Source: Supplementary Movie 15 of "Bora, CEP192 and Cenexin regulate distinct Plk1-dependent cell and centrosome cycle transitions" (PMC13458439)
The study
The authors work in human cells on the kinase Plk1 and three proteins that help activate it, Bora (cytoplasmic), Cep192 and Cenexin (both centrosomal). They deplete these by siRNA, singly or together, and examine the cell cycle and centrosomes.

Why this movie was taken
It belongs to a live-imaging series timing cell-cycle phases after depletion; this one follows S phase. hTERT-RPE1 cells with endogenously tagged mRuby-PCNA were treated with siRNAs against both Cep192 and Cenexin. PCNA is a replication-fork protein: the authors score diffuse, low nuclear signal as G1, punctate as S, and more uniform, brighter signal as G2. The imaging medium also contained SiR-tubulin (microtubules) and SPY505-DNA (DNA). The colour key is not stated; red is probably PCNA, green microtubules and blue DNA. Single panel, one frame every 10 min, clock in h:min from 00:00 to 10:10. Z-slices were 1 µm apart; how they are displayed is not stated. Scale bar 5 µm.

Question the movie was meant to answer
How does the nuclear PCNA pattern change over time in cells depleted of both Cep192 and Cenexin, and how long does S phase last?

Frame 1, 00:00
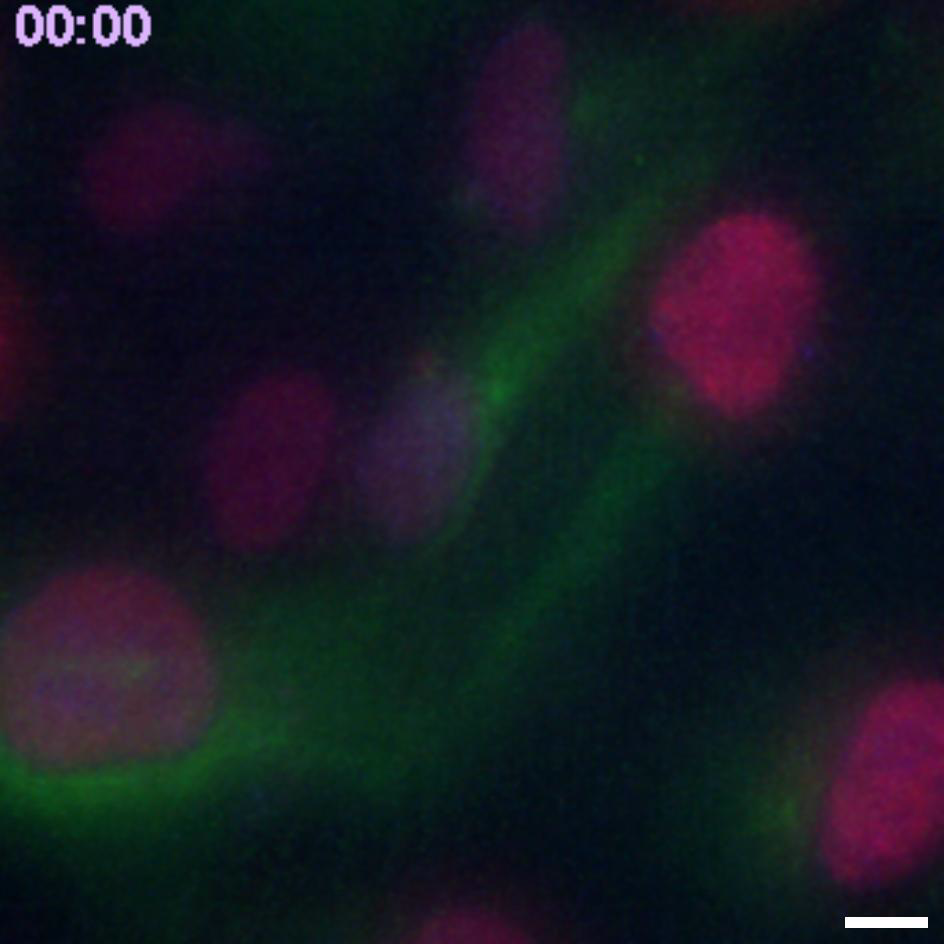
These are human RPE1 cells, which pass through G1, S, G2 and mitosis asynchronously. PCNA is the sliding clamp that holds DNA polymerases on their template. It is spread through the nucleoplasm in G1, gathers at active replication sites in S phase, and disperses again at a higher level in G2. Plk1 is best known for driving mitotic entry and centrosome maturation, with Bora helping Aurora A activate it and Cep192 providing a centrosomal platform. Cenexin marks the mother centriole's appendages. Removing Cep192 and Cenexin together asks whether losing these centrosomal inputs alters progress through S phase, which the lifetime of PCNA foci will report.

The population appears to be in mixed cell-cycle states. Four smaller nuclei carry weak, diffuse PCNA, as expected for G1, although quiescent cells could look the same. Two nuclei on the right hold much more PCNA, finely grained but without distinct foci; they could be in G2, or in early S with replication sites too small to resolve here. The large, rounded nucleus at the left has intermediate, smooth PCNA and cannot be staged from one frame. Interphase microtubules run along the elongated cell bodies and curve around that large nucleus, and no spindle is evident.

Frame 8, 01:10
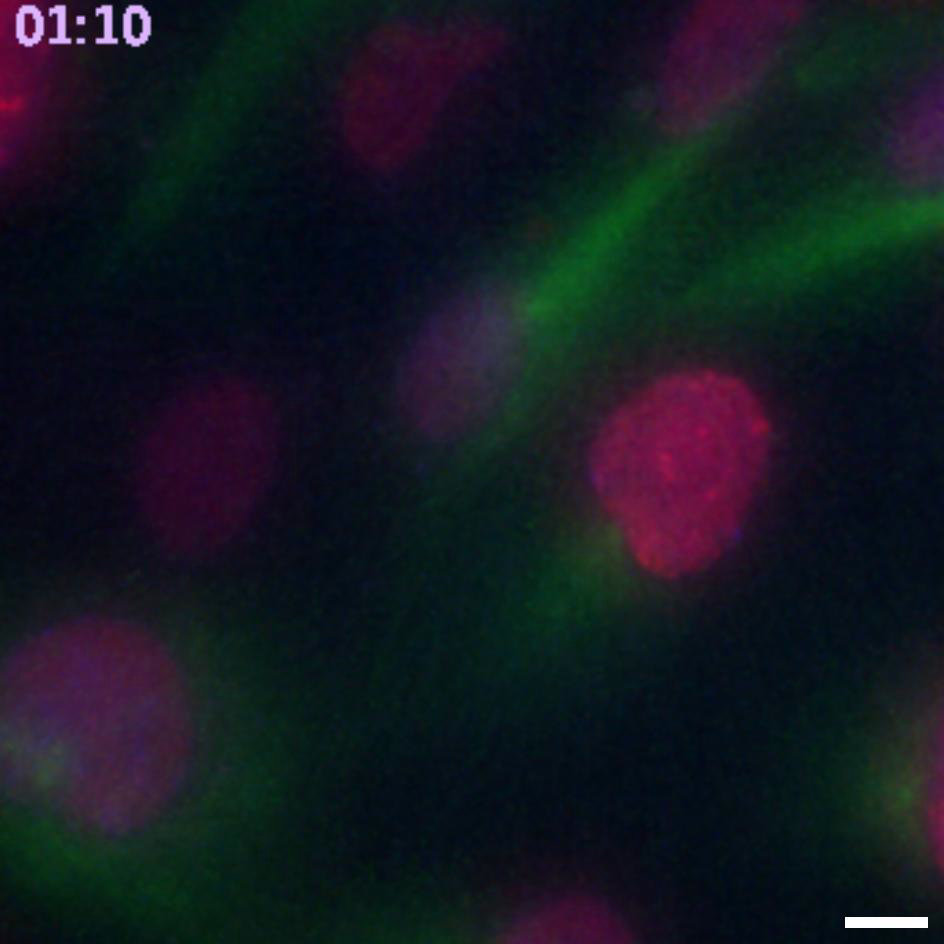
The bright nucleus on the right is replicating its DNA. Its finely grained PCNA has sorted into distinct foci: two compact patches at its lower end stand out by 00:20–00:30, and by 01:10 separate spots lie inside the nucleus and along its rim. This favours S phase over G2, where PCNA should become more uniform. In other mammalian cells, early S has many tiny sites and mid S has larger ones near the nuclear envelope and nucleoli, so this cell is probably passing from early towards mid S, although a change in focal plane could also sharpen the foci. Its S-phase onset probably predates the movie, because its PCNA was already grainier at 00:00 than that of the smooth left nucleus. Replication sites therefore still form and reorganise under the double siRNA treatment.

The dim nuclei keep weak, diffuse PCNA, consistent with G1 or quiescence, and the large left nucleus stays smooth and unstaged. The replicating cell's nucleus has moved about 10 µm, towards a patch of microtubules beside it, so the cells stay motile.

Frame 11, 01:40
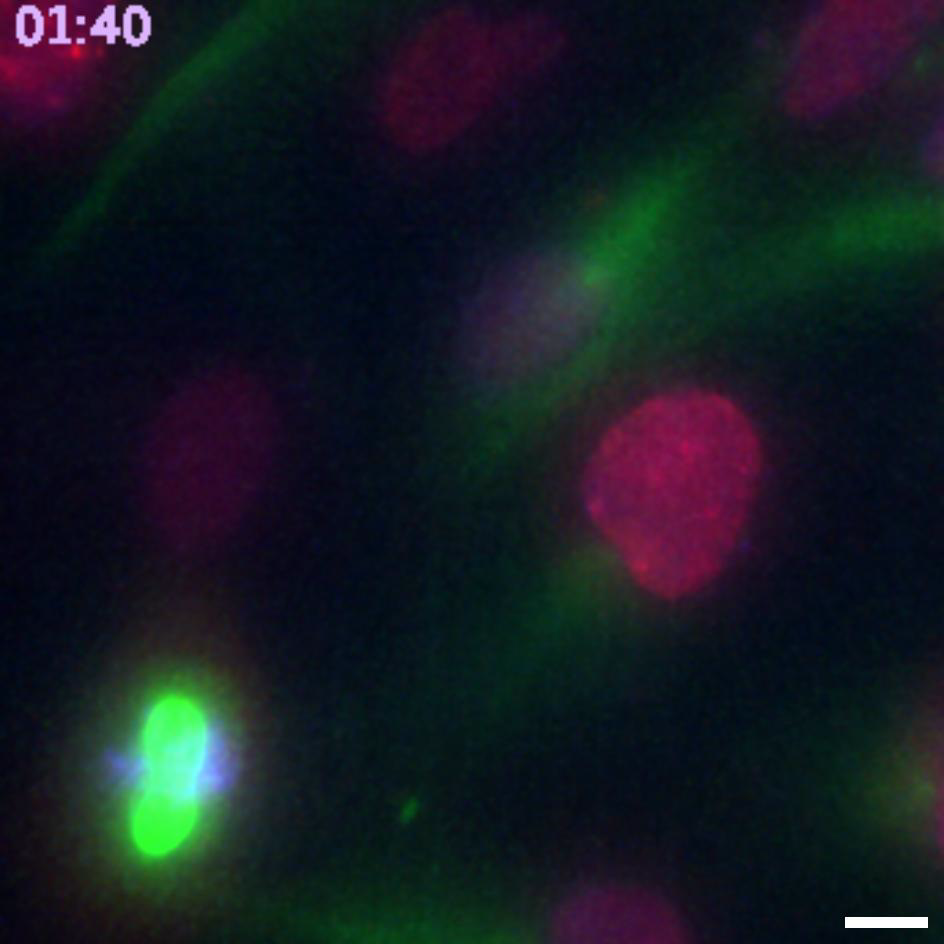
The large left cell has entered mitosis, so its smooth, intermediate PCNA was that of a G2 or prophase nucleus. At 01:20 microtubules gather at two places, on the nuclear edge and in an indentation almost opposite, probably the separated centrosomes. By 01:30 the nuclear PCNA is gone, as expected when envelope breakdown releases it into the cytoplasm, and a dense microtubule mass sits among condensed chromosomes. By 01:40 this has become a bipolar spindle with chromosomes across its middle, in late prometaphase or metaphase. Cep192 loss often impairs spindle assembly in other human cells, so this cell may retain some Cep192 or use chromosome-driven assembly; the movie cannot tell which. Mitotic entry is at least still possible after the double siRNA treatment.

The bright cell on the right keeps its fine PCNA foci and remains in S phase. A nucleus entering at the upper left also carries coarse, bright foci, suggesting a later S-phase stage.

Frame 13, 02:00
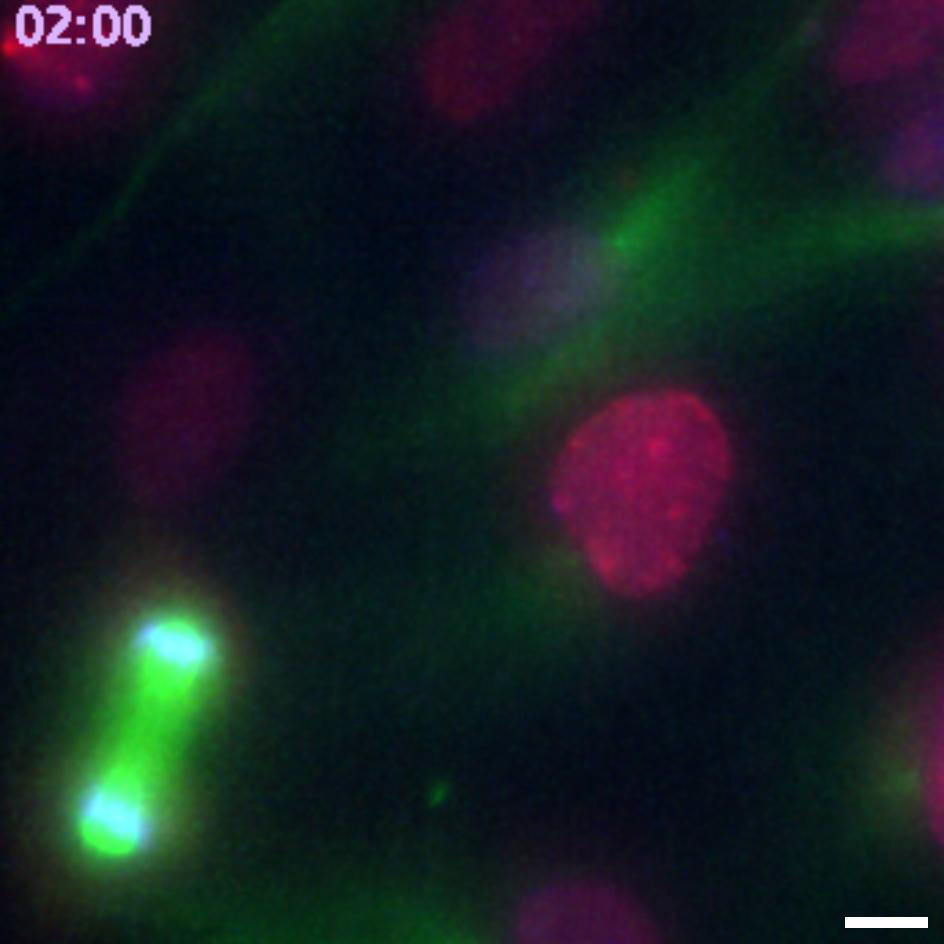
The mitotic cell has satisfied its spindle checkpoint and separated its sister chromatids. At 01:50 the chromosomes still form a plate across a bipolar spindle; by 02:00 they are two compact masses about 11 µm apart near opposite ends of a longer microtubule array. This is late anaphase. Chromatid separation requires APC/C-Cdc20 to trigger securin and cyclin B destruction, freeing separase to cut cohesin. The spindle has lengthened from roughly 10 to 15 µm, so anaphase B elongation is under way, probably through sliding of overlapping midzone microtubules and cortical pulling. No lagging chromosomes are evident at this resolution. Envelope breakdown to anaphase took 20–40 min, close to what is usual for RPE1, so this cell shows no prolonged arrest, though its residual Cep192 and Cenexin are unknown.

The bright right-hand nucleus remains in S phase, with scattered PCNA foci, a few now slightly larger. The dim nuclei stay diffuse.

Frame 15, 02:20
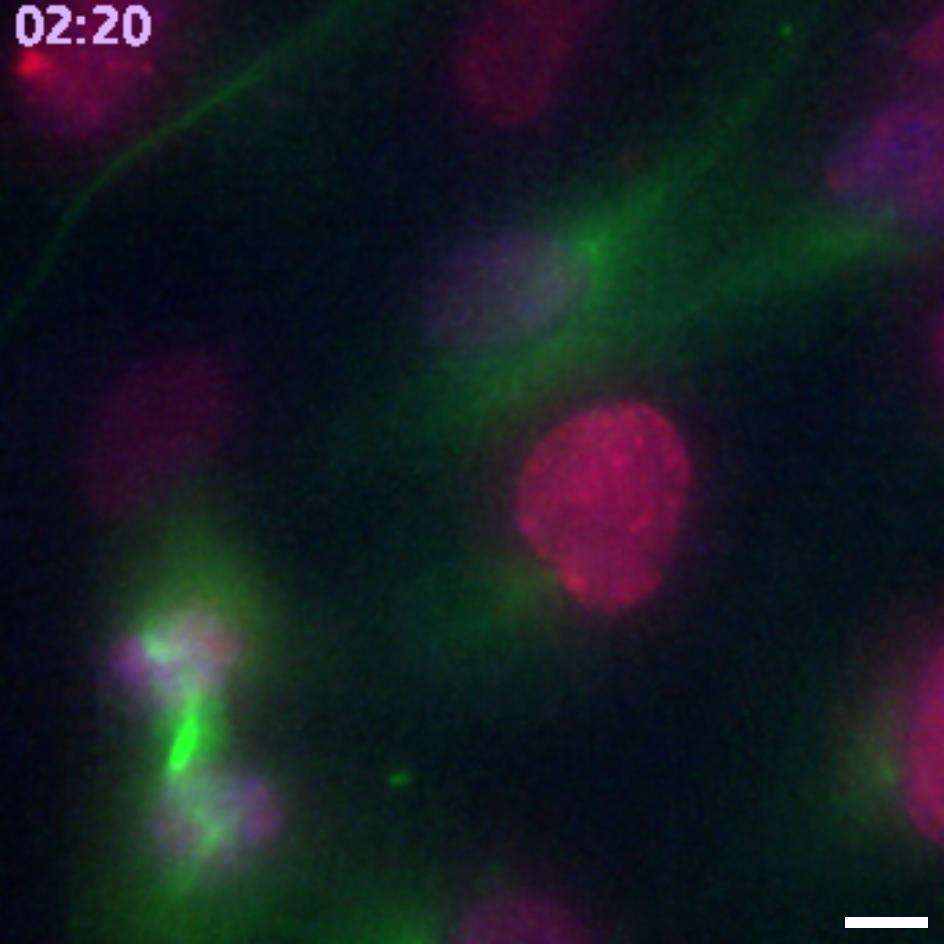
The divided cell has moved from anaphase into telophase and is finishing cytokinesis. By 02:10 the broad spindle has collapsed into one dense bundle between the chromosome masses, and by 02:20 its bright core has shortened to about 4 µm. This is probably a forming midbody: an ingressing actomyosin furrow would squeeze the antiparallel midzone microtubules together, though the furrow itself is unlabelled. Most polar microtubules have disassembled, and the chromosome masses remain about 10 µm apart, so anaphase B is essentially over.

The chromatin is decondensing into dimmer, lobed daughter nuclei that regain PCNA signal, suggesting that envelopes are resealing and nuclear import is resuming as Cdk1 substrates are dephosphorylated. Their lobes, with microtubules between them, may be normal telophase shapes or imperfect reassembly; later frames should tell. Abscission is not yet evident.

The bright right-hand nucleus keeps fine PCNA foci and the upper-left one a large patch, so both remain in S phase.

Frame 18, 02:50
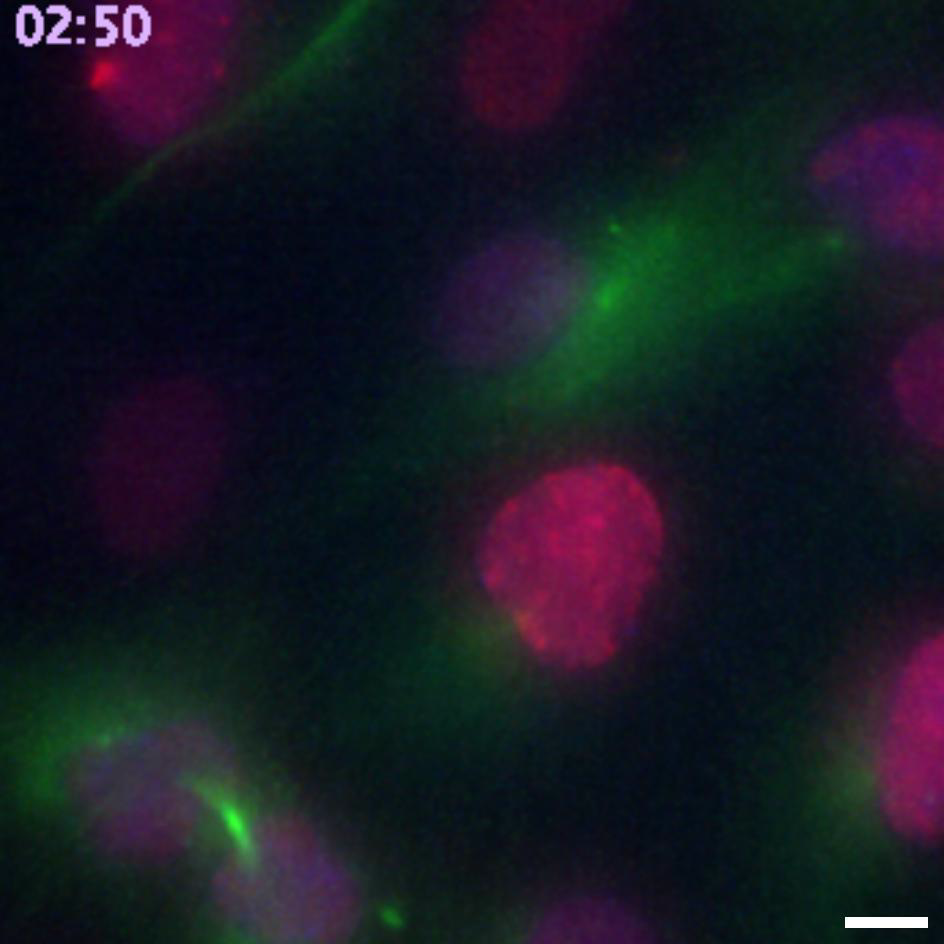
The daughter cells are entering G1, rebuilding interphase nuclei while a microtubule bridge still joins them. Their chromatin has spread into smooth nuclei about 9 µm long, with weak, diffuse PCNA, as expected when import refills the nucleus but no replication forks are running. The lower daughter's lobes had merged into a rounded nucleus by 02:40; its sister keeps an indentation facing the bridge, though shallower, so the earlier lobing looks mostly like normal telophase reassembly. The midbody bundle thins and bends as the pair rotates, and microtubules reappear around the upper daughter's nucleus, so abscission is still pending. A short microtubule rod beside the pair turns freely and is probably an old midbody remnant.

The central bright nucleus has drifted about 4 µm but stays punctate, with brighter sites along its lower rim, so S phase continues. The upper-left nucleus, now more fully in view, has one dominant PCNA focus and a few small peripheral ones, a pattern typical of late S, when heterochromatin replicates.

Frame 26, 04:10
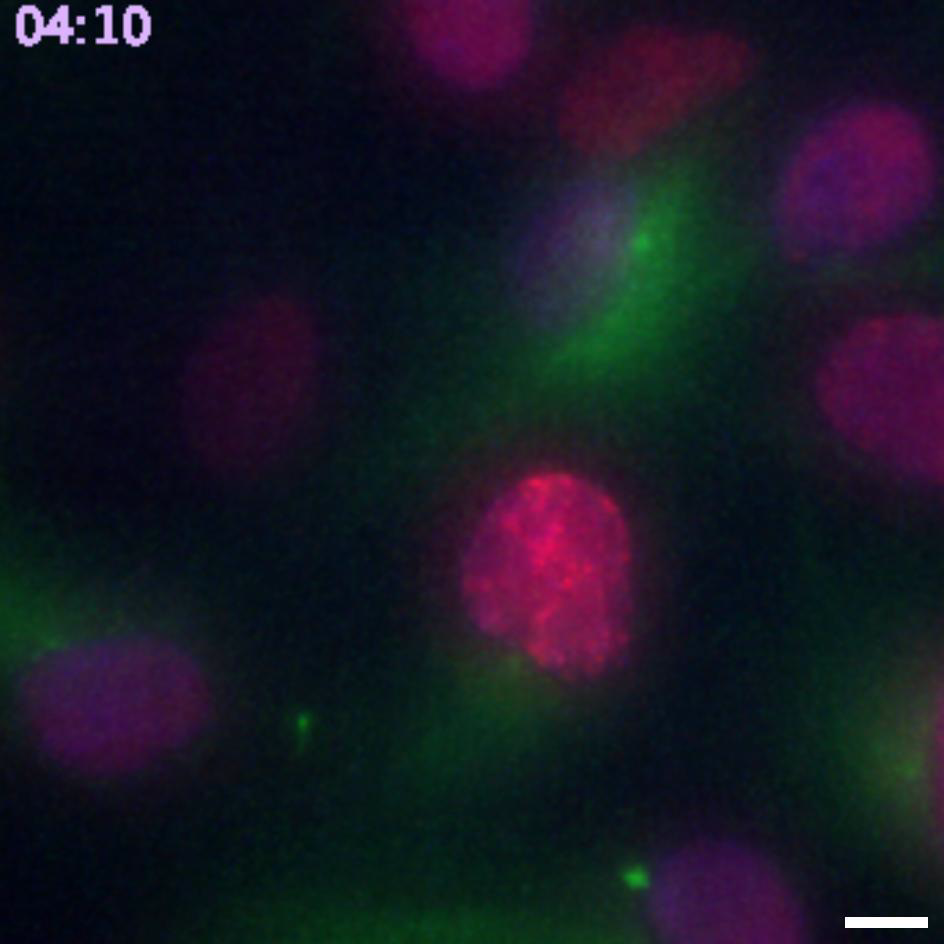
The central cell is moving deeper into S phase, probably from mid towards late. Its many fine PCNA sites give way to fewer, coarser foci: spots strengthen along the rim and inside the nucleus by 03:20–03:40, then fill a bright central band by 04:10. Clusters of forks probably now copy later-replicating chromatin, around nucleoli and at the nuclear edge. With the first distinct foci seen at 00:20, this cell has spent at least 3 h 50 min in S phase.

The upper-left nucleus completes its own late pattern: its dominant PCNA focus shrinks and fades step by step from 03:10, is still faintly visible at 03:50, and is absent from the smooth nucleus seen at 04:00. This suggests S-phase completion and G2 entry, although part of the nucleus lies outside the field.

The daughters are probably completing abscission. Their dense bridge thins by 03:20 as they separate, and by 04:00 a small tubulin remnant lies free of the remaining daughter; membrane scission itself is unlabelled. That daughter's nucleus is now a smooth oval with diffuse PCNA, supporting normal reassembly and G1.

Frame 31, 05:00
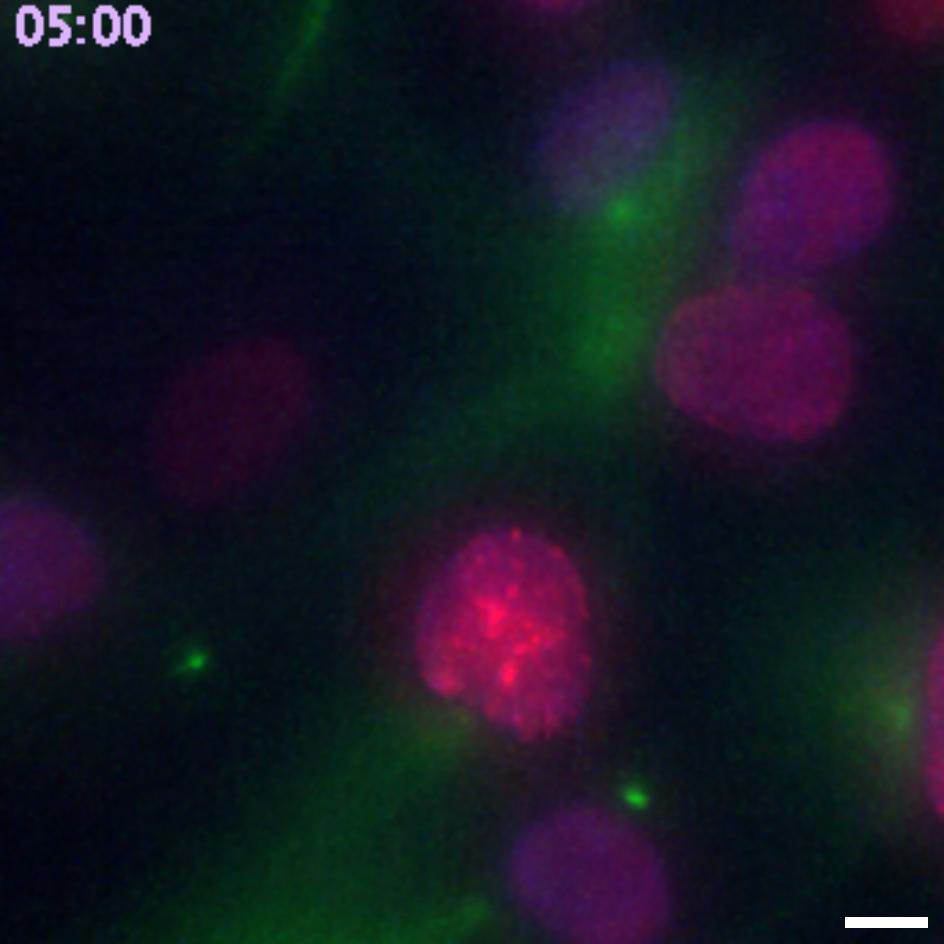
The central cell is still in S phase and has moved further towards its late pattern. Its PCNA is redistributing from a broad central band into a smaller number of coarse internal clusters, with one patch growing brighter beside the nuclear indentation by 04:40 and the interior clusters clearest at 05:00. Fork clusters are probably now copying later-replicating chromatin around nucleoli and in heterochromatin. Small rim foci persist, so S phase is not finished; distinct foci have now lasted at least 4 h 40 min.

A larger cell has crawled about 10 µm in from the right. Its PCNA is intermediate and nearly smooth with a faint grain, which fits G2 or very early S. The dim nuclei remain diffuse.

The upper central cell keeps a compact microtubule focus beside its moving nucleus, probably a centrosome still organising interphase microtubules. By contrast, the lower nucleus slides past its tubulin spot, which suggests a midbody remnant rather than a centrosome.

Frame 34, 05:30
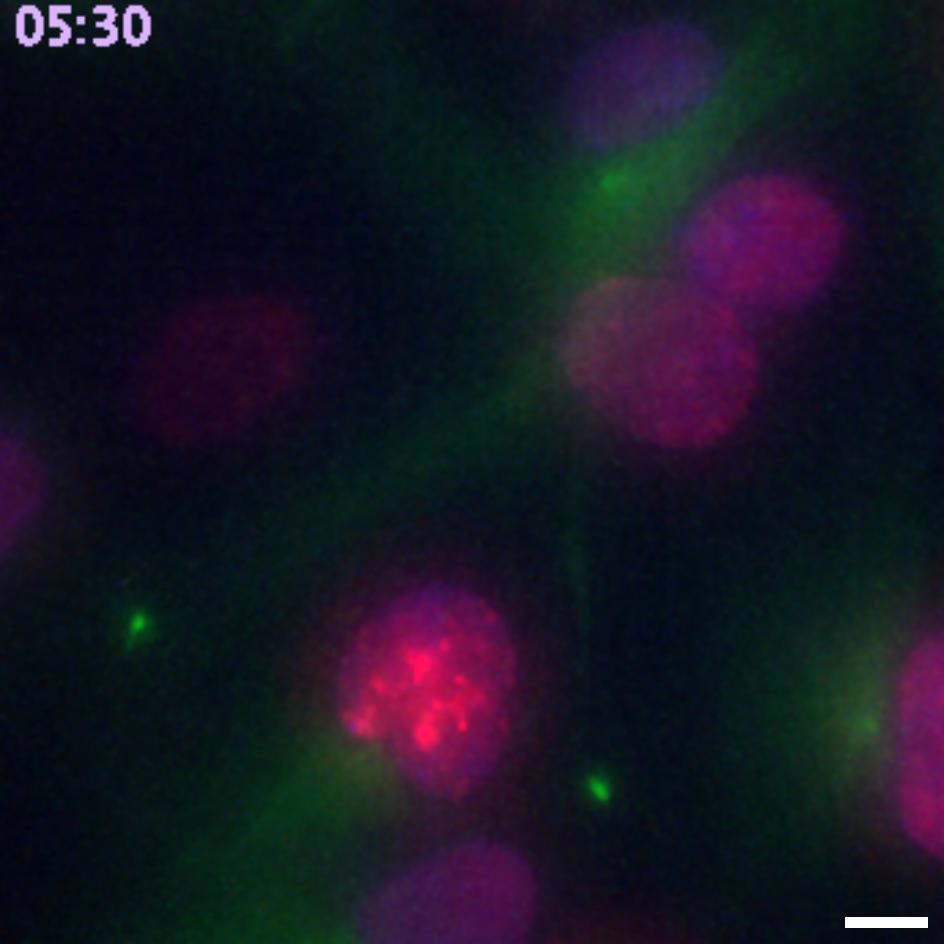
The central cell is now in a clearer late-S pattern: its remaining PCNA is concentrating at a few large replication sites as the fine ones finish. Between 05:00 and 05:30 the small foci along the rim and lower end fade. Two interior clusters and the patch beside the indentation stay bright and become more compact, against smoother nucleoplasm. PCNA is probably being unloaded where copying is complete while forks remain grouped in late-replicating heterochromatin, although a small focus shift could also dim rim foci. Distinct foci have now lasted at least 5 h 10 min, with no sign yet of the even PCNA of G2.

The nucleus moves about 6 µm while the microtubule-rich zone stays at its indentation, so replication continues as the cell migrates. The larger neighbour also advances about 6 µm and still has nearly smooth PCNA, so G2 and very early S remain possible. The lower nucleus leaves its tubulin spot farther behind, strengthening the midbody-remnant reading.

